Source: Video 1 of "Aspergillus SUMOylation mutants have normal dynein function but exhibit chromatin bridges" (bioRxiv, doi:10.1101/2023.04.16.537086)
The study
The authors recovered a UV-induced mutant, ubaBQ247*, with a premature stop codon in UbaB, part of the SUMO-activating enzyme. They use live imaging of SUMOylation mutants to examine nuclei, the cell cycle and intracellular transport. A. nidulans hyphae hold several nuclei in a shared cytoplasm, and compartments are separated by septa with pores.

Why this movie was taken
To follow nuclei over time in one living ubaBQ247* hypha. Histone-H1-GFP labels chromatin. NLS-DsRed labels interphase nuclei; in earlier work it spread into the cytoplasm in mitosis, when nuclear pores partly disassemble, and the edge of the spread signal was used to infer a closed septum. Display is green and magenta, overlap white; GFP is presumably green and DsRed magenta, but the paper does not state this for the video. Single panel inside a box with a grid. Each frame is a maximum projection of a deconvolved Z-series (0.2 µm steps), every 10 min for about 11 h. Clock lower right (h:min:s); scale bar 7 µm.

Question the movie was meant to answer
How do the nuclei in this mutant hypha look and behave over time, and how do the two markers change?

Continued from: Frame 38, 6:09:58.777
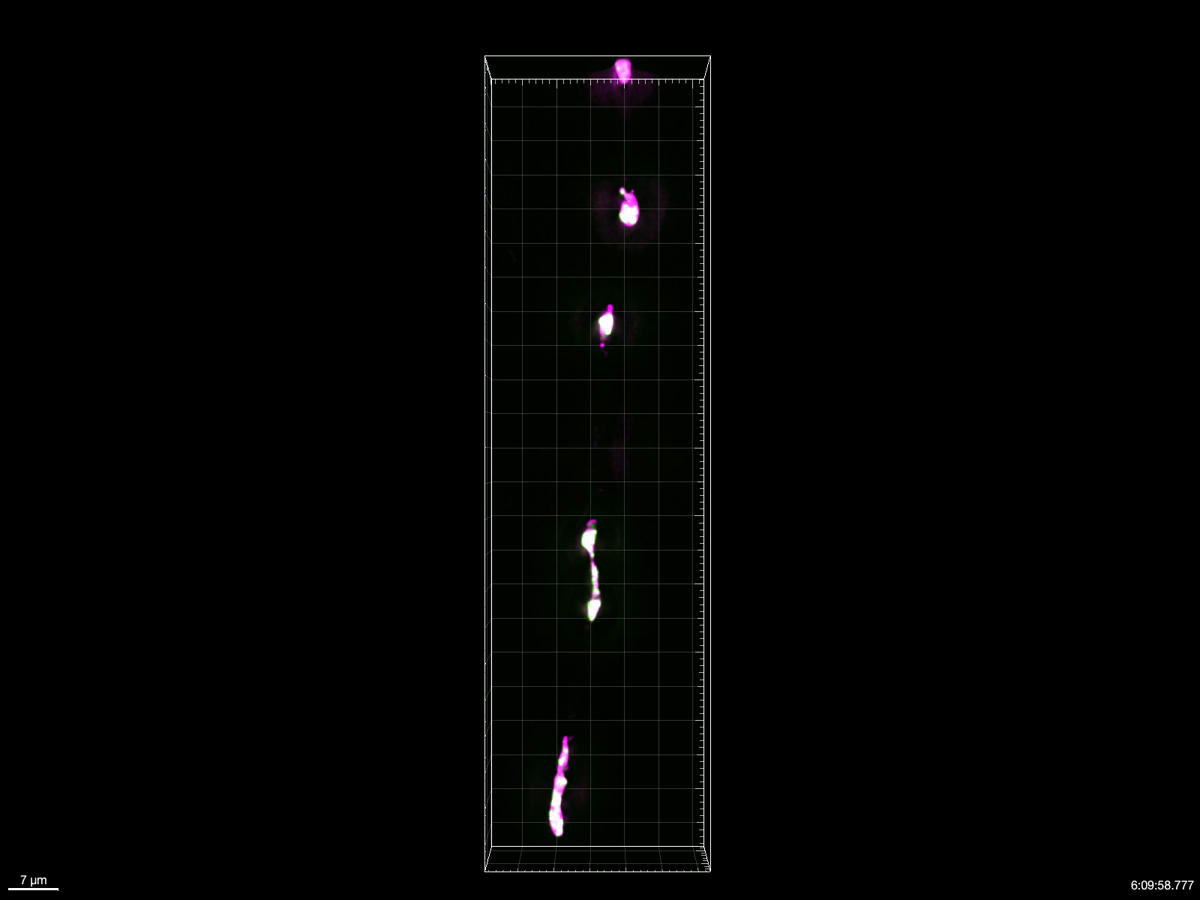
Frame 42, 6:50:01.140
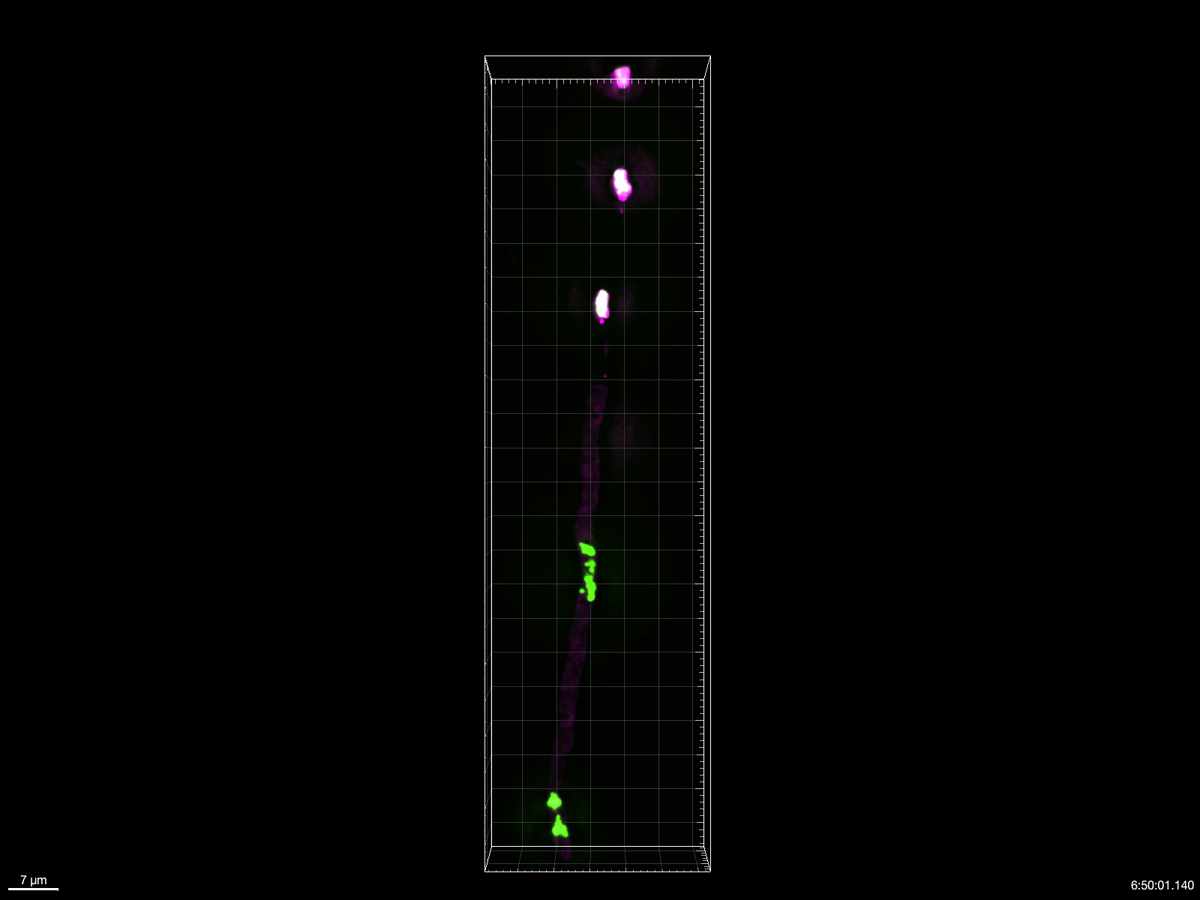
The two nuclei ahead enter a second mitosis together about five hours after the first, and the joined one enters without having separated. Its lobes stretch again to about 15 µm by 6:30:00; ten minutes later the H1-GFP has condensed to about 8 µm, still linked, and NLS-DsRed has spread into the cytoplasm. By 6:50:01 that chromatin lies in several uneven pieces, while the front nucleus has divided into two masses about 4 µm apart, possibly anaphase. Neither has regained DsRed, so dispersal has lasted at least ten minutes. Most nuclei spent under twenty minutes in that state last time, so ten-minute sampling cannot show whether this exit is slower; tangled chromatin delaying it through the spindle checkpoint is only a possibility.

The three rear nuclei stay in interphase. Spread DsRed now stops ahead of a nucleus that shared the first mitosis, so another septum has probably formed and closed since then, uncoupling it. That nucleus points a DsRed knob toward the edge, with a faint bead just behind it, perhaps a thin envelope thread reaching the new pore.

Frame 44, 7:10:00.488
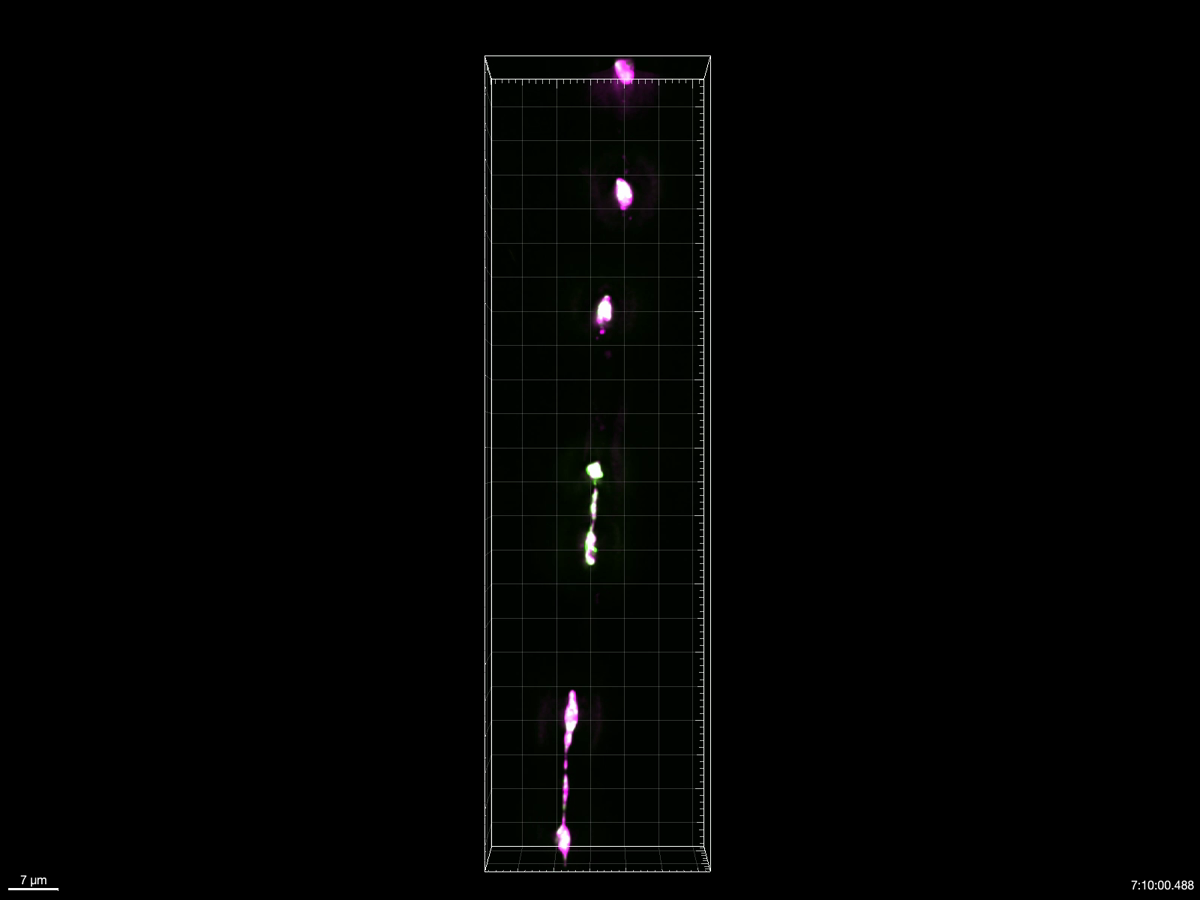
Both dividing nuclei leave mitosis without fully separating. By 6:59:59 the cytoplasmic DsRed has cleared and most chromatin imports it again, so the dispersed state lasted less than thirty minutes and tangled chromatin did not hold these nuclei in mitosis. In other work, *A. nidulans* nuclei without spindles stay arrested for about 45 minutes (PMC4492595). Their rear masses have also moved fast, about 9 µm in the joined nucleus and 15 µm in the front one, probably through late spindle elongation followed by motor transport; after that the spacing changes little.

Each now forms a beaded dumbbell. The joined nucleus spans about 14 µm, with H1-GFP along its link, so chromatin probably still bridges it. The front one spans about 23 µm on a thinner, mainly DsRed strand with faint H1-GFP. A second division has therefore reproduced the connected state.

In the joined nucleus, the rear lobe is still DsRed-poor at 6:59:59, while its partner is full, and catches up by 7:10:00. Import thus recovers locally, perhaps because the envelope resealed there later or the narrow link limits exchange. The three nuclei behind stay in interphase.

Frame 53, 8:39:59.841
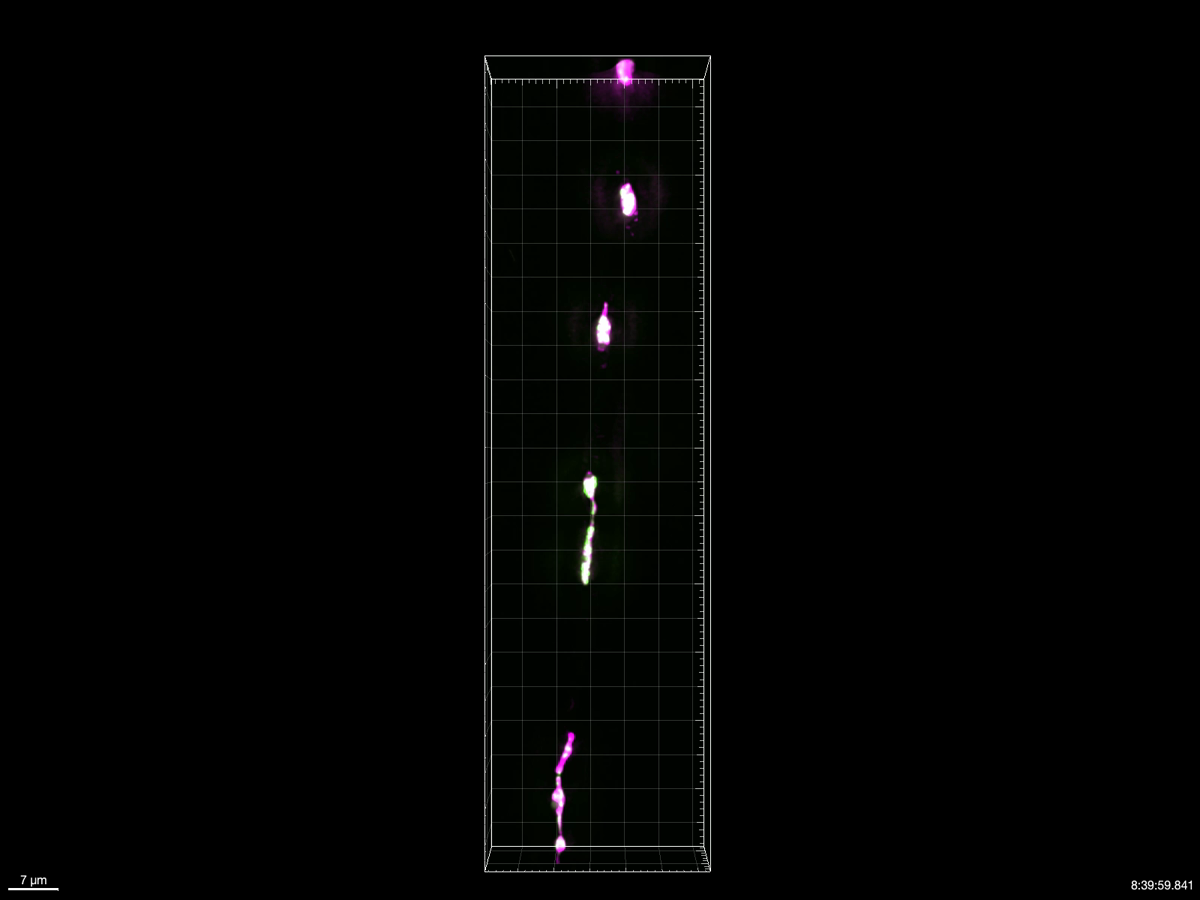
Both unseparated nuclei keep changing shape after mitosis, which suggests that neither chromatin connection has been cut. The joined nucleus stretches to about 16 µm by 7:39:59, with compact H1-GFP masses at its ends, and is still about 15 µm long at 8:00:03. It then contracts within ten minutes to a 10 µm, two-lobed rod before lengthening again to about 15 µm, now with much of its chromatin strung along the front half. The quick shortening fits release of a pull and elastic recoil, though opposing motors could also push the lobes together.

The front nucleus behaves differently: within ten minutes its main chromatin mass shifts forward, leaving a small DsRed-rich, H1-poor rear extension. Chromatin probably slid through the connected envelope toward the front lobe. By 8:39:59 two H1-GFP masses are again visible, about 6 µm apart.

Behind the second inferred septum, the nearest nucleus advances about 3 µm and its DsRed-rich point switches from front to rear, as before. NLS-DsRed stays nuclear throughout, so interphase continues.

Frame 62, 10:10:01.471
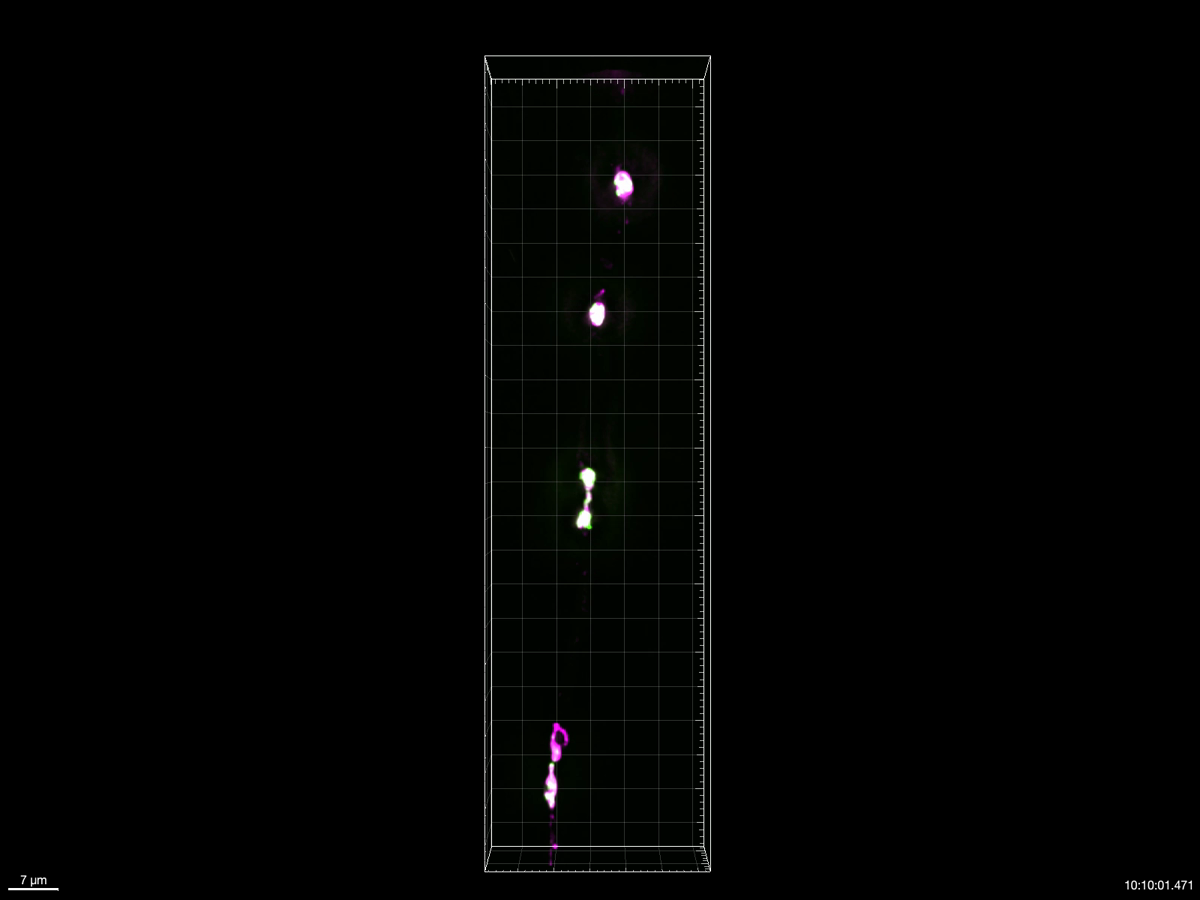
Both connected nuclei contract as their chromatin is drawn back together, but neither resolves its link. The joined nucleus shortens from about 15 to 9 µm by 9:20:03, almost entirely because its front lobe falls back while its rear end shifts little. It then stays at about 8–10 µm, reopening as a dumbbell with lobes about 6 µm apart and H1-GFP along the link. This stepwise shortening over forty minutes suggests a fading pull or shifting motor balance more than one sudden recoil.

In the front nucleus, the leading H1-GFP mass rejoins the rear one between 8:59:59 and 9:10:14, leaving a thin, beaded, mostly DsRed strand toward the presumed tip. It is probably an envelope tether, perhaps to a nucleus out of view. Its H1-poor rear extension lengthens to about 7 µm by 9:59:59, then folds into a loop within ten minutes, as a slack membrane tube would once tension is lost.

Behind the second inferred septum, the nearest nucleus backs up and rounds. NLS-DsRed stays nuclear, so no mitosis is caught.

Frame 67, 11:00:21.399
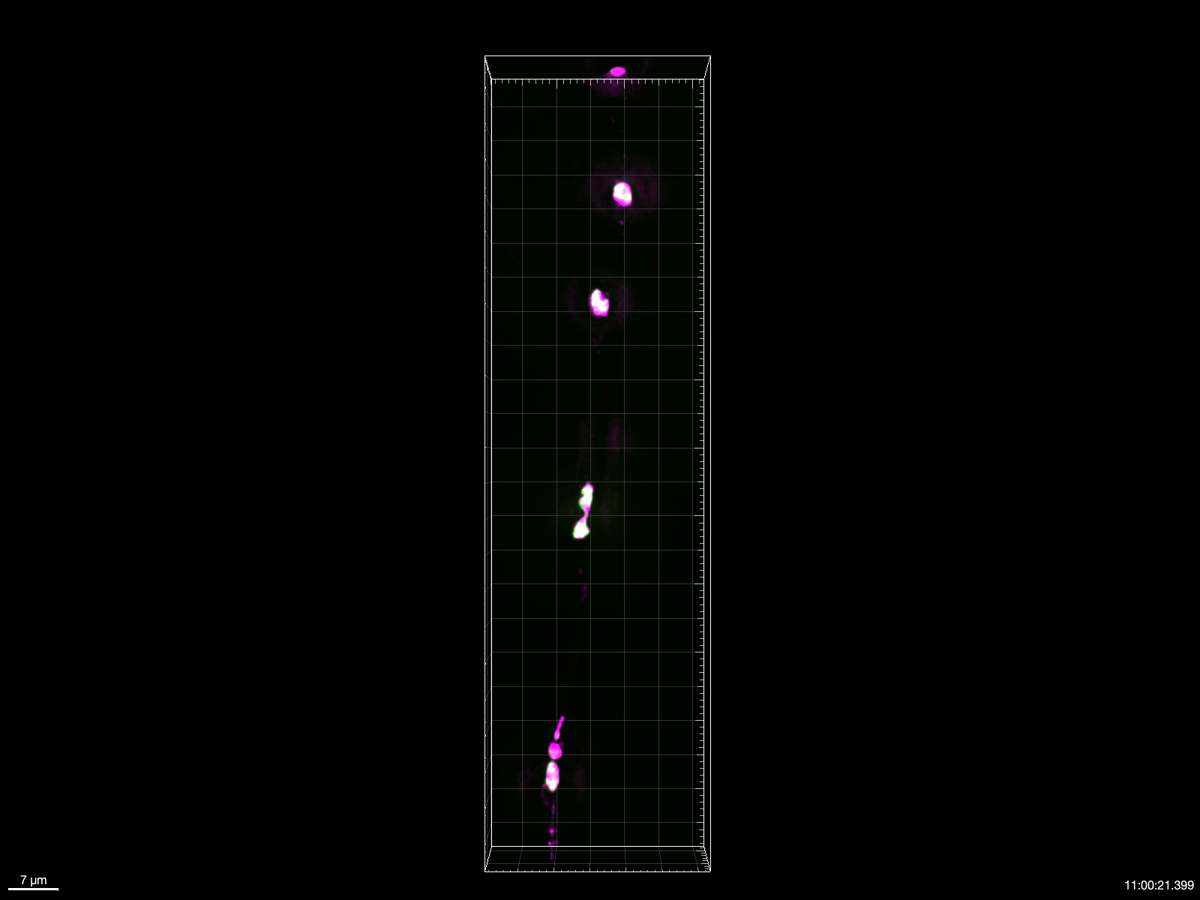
The connected nuclei end up still unseparated and still in interphase, with NLS-DsRed retained about four hours after their last mitosis. That is shorter than the five-hour gap between the two mitoses, so it does not show a cell-cycle delay.

The joined nucleus repeatedly opens and closes, spanning about 9 µm at 10:30, 7 µm at 10:40, nearly 11 µm at 10:50 and 8 µm at 11:00. Its link carries clear H1-GFP and DsRed at 10:30, thins to a bare trace of both at its greatest stretch, and yet is visible in both again ten minutes later as the lobes come back together. An envelope tether under fluctuating motor pulls, with recoil, probably persists, and a thin chromatin thread within it is likely but less certain.

In the front nucleus, the looped extension unfolds, beads and ends as a straight, tapered rear process beside a round DsRed-rich swelling, while H1-GFP compacts into an oval about 4 µm long. Tension has probably returned and nucleoplasm pooled locally; the forward tether remains.

The joined nucleus and the two behind the second inferred septum also shift back and forth together by 1–3 µm, which could be flow or sample drift rather than individual transport.

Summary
Nuclei in this ubaBQ247\* hypha import NLS-DsRed in interphase, release it in mitosis, and are moved along the tube, probably by microtubule motors and flow. At 0:00:00 seven interphase nuclei form a row, the rear two joined by a thin strand carrying NLS-DsRed and faint H1-GFP beads, probably a chromatin bridge. By 1:39:58 six are in mitosis together; the rearmost, probably behind a closed septum that the bridge crosses, stays in interphase. Most chromatin has resumed import by 1:49:57 and the last mass by 1:59:58, but few clean daughter pairs appear and some chromatin stays linked.

During about 4.5 hours of interphase, one joined nucleus repeatedly opens and closes, reaching about 22 µm at 5:39:59 without obvious leakage. The two foremost nuclei enter a second mitosis by 6:40, including the joined one, while nuclei behind a second inferred septum do not. Import is restored by 7:10:00, with both nuclei still beaded dumbbells. Until 11:00:21 they stretch, contract and shift chromatin; the joined nucleus remains unresolved, and the front one keeps a thin forward tether.

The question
The movie answers this partly. Nuclei look lobed, beaded or stretched, and division usually fails to give cleanly separated daughters (1:49:57, 7:10:00). H1-GFP condenses, lies in uneven masses and often lines the links, before as well as after the first mitosis. NLS-DsRed disperses at about 1:40 and 6:40–6:50, returns within about 10–20 minutes, and stays nuclear between those times, so import and containment largely work. Linked nuclei persist for hours and can enter and leave mitosis still joined (6:09:58 to 7:10:00). In yeast, resolving catenated DNA involves SUMOylation of topoisomerase II (PMC12802923), so unresolved sister DNA is a plausible cause here, but one hypha without a wild-type control cannot attribute the bridges to lost SUMOylation. Ten-minute sampling hides spindle steps, the exact length of mitosis and ancestry, and several nuclei leave the field.

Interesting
First, linked lobes separate and return for hours (5:39:59, 6:09:58, 11:00:21), so the links may be elastic envelope tubes, several of them visibly holding chromatin. Persistence is well supported, though at greatest stretch near the end the link thins to a trace in both markers, and motors as the cause are a guess. An envelope marker, laser cutting of the strand, and dynein or microtubule inhibition would test this.

Second, chromatin is late to regain DsRed in places: the stretched mass at 1:49:57, and one lobe of the joined nucleus at 6:59:59 while its partner was full. Envelope or pores may reassemble locally where chromatin is strained. I am moderately sure of the lag, not the cause; tagged nucleoporins imaged every few seconds would help.

Third, an H1-GFP bead in the early bridge stays within about 1 µm of one spot from the start, and the later edge of spread DsRed lies there too (1:39:58), so the bridge probably threads a septal pore. The pore still closes well enough to block DsRed, and the bridge's front half is then lost, so the septum may pinch or cut an unresolved bridge rather than wait for it. Confidence is moderate for the position and low for cutting, because no septum is visible and a thread briefly reaches the site again at about 2:30; a cell-wall stain with a pore marker would test it.

